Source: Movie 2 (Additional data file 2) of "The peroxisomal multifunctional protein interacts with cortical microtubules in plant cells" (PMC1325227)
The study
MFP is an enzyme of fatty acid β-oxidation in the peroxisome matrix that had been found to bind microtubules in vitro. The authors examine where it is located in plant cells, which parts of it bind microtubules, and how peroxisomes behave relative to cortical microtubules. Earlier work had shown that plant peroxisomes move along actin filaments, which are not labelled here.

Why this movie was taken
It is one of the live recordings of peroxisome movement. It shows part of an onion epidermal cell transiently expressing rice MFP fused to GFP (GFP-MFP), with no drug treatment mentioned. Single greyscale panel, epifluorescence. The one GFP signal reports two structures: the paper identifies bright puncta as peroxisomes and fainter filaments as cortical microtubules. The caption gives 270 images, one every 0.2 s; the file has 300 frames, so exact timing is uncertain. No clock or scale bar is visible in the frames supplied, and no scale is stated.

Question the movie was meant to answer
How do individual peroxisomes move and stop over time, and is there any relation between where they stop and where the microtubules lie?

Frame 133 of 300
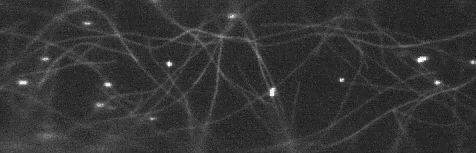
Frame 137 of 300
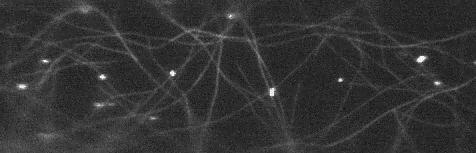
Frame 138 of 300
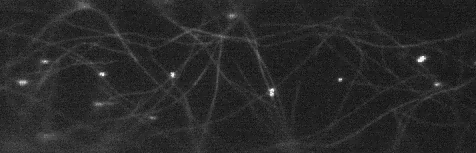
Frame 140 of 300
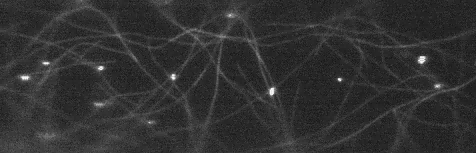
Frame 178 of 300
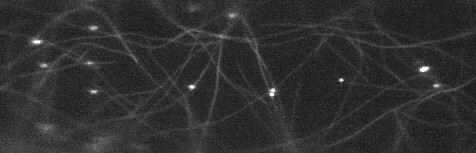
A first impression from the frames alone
The parked large peroxisome appears to make a half-turn just before it is released. The notes call it parked, but its long axis changes in order: lying flat at 129, tilted at 133 and 137, nearly upright with stacked lobes at 140, tilted the opposite way at 146, and nearly flat again by 154-163. That sequence fits rotation in one sense by about half a turn in roughly 25-35 frames. Its slow drift begins during the turn, and the longer run to the bundle follows from about 178. A body held by several contacts should not turn freely, so the turn may mark loss of contacts until a single pivot remains, or torque from motors on crossed actin tracks. Two touching organelles circling each other would look alike.

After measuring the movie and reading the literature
Parked peroxisome swings back and forth, then leaves
One large parked peroxisome tilts sharply a few frames before its first small jump, but it swings one way and then back again rather than making a steady half-turn.

What cannot be tested comes first: contacts, actin tracks and tilt in depth are not visible, so the proposed cause, loss of contacts or motor torque, stays open. The one-sense half-turn can be tested, and it failed in the one body concerned.

The large parked peroxisome does tilt. Its long axis goes from 6° at frame 129 to 59° at 140, is almost round at 141, lies at 140-160° over 142-146, then at 68° (147), 39° (149) and 11° (150). In quiet stretches it wanders by 5-6°, and five ways of outlining it give the same sequence. The microtubules do not shift, frames are not repeated, and the tilt survives in dim, almost unsaturated frames.

The first reader's stills skipped 147-149, when the axis turns back. Two near-90° steps make the net angle uncertain, but the reversal remains on either branch. The fast part takes about ten frames.

Timing partly favours the reader. The tilt at 140 comes about six frames before a jump at 146. Earlier rounding at 111 and 120 is not a measurable tilt, and only one frame, 29, shows an earlier strong parked tilt. But the body had also strayed 3.5 pixels at 120 without leaving, it rests again over 153-162, and it keeps tilting after it leaves. Shape change and movement are correlated even while it is parked (r = 0.63), so that link does not single out release.

Other bodies give a mixed answer. All four selected elongated bodies or pairs that left, one here, one in movie 1 (by eye) and two in oryzalin-treated movie 3, changed axis near departure. I chose them for their shape and have no chance rate. The one doublet that stayed rocked for 300 frames within about 57°. Movie 1's dumbbell later pivoted both ways at a microtubule. Turning in movie 3 occurred in a cell treated to remove microtubules.

The plain reading is a non-round peroxisome rocking on a loose or changing attachment; a motor pull that swings it during displacement is the main rival.

The paper reports oscillation at fixed places and a dumbbell that tethers and releases, and its Fig. 6 shows that dumbbell's axis change without measuring it. Nearest in print is a big turn in a pause before a run in an animal cell (PMC5638882); rotation in pauses is also reported for endosomes (PMC11304332). What is left is one measured reversing swing in a plant peroxisome.

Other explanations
1) Motor pull or torque swings the body as it is being displaced, for example on crossed actin tracks: about 30%. For: tilt precedes the jump; shape change and displacement over 5 frames are correlated in this body (r = 0.45 over 20-200, 0.63 over 20-139, circular-shift p < 0.001), much less in the doublet (r = 0.16, p = 0.046). Against: the correlation is already there while parked, so it does not mark release, and centroid and shape come from the same pixels. Actin is unlabelled.
2) Two touching organelles rearranging: about 15%. For: pairs occur in movies 2 and 3. Against: it travels as one body and its summed signal is nearly constant. Saturation hides any lobes.
3) One-sense half-turn on a last pivot: about 3%. Against: frames 147-151 reverse; it rests again over 153-162. Contacts are not visible.
4) Saturation, codec or drift artefact: about 2%. Against: checks.
Tipping out of the focal plane may contribute to any of 1-3 and cannot be measured; near-round frames 111, 120 and 141 suggest it.

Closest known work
PMC5638882 (opened, keyword passages) is nearest: one animal-cell cargo made a big turn during a pause and then moved laterally, attributed to track switching. Same: turn before a run. Differs: gold nanorod cargo, 3D angles, animal cell.
PMC11304332 (opened, keyword passages): endosomes rotate discontinuously in pauses and runs, interpreted as motor exchange before movement resumes; many events.
PMC1325227 (source, opened): same system; oscillation, dumbbell tether and release.
PMC13680970 (opened, keyword passages): wiggling pauses of plant organelles, prolonged for mitochondria by microtubule anchoring; orientation not seen in the passages read.
PMC9767927 (search abstract only): motor-torque yawing of kinesin-coated nanorods in vitro.
Left as new: only a measured, reversing swing in 1 plant peroxisome near its first jump.

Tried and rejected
Corrected from my first version: I had said tilt and first movement were simultaneous; a check puts tilt first, by about 6 frames, in this one event. I had counted 110-124 as tilting without departure; at 111 and 120 the normalised elongation is only 0.08 and 0.04, so those are rounding, not measurable tilts. The only earlier parked tilt over 35° with elongation above 0.25 is one frame, 29 (139°, elongation 0.30), soon after arrival. Naive unwrapping is rejected because the net angle depends on the branch. Movie 3 tracks of round puncta have meaningless angles and some tracks jumped to neighbours; movie 3 late angles of the elongated body come at aspect ratio about 1.2-1.5. Movie 1 first pass was judged by eye. Not testable: actin tracks, number of contacts, depth tilt. Not done: microtubule contact at the parking spot; a turning rate for non-departing elongated bodies beyond one doublet.

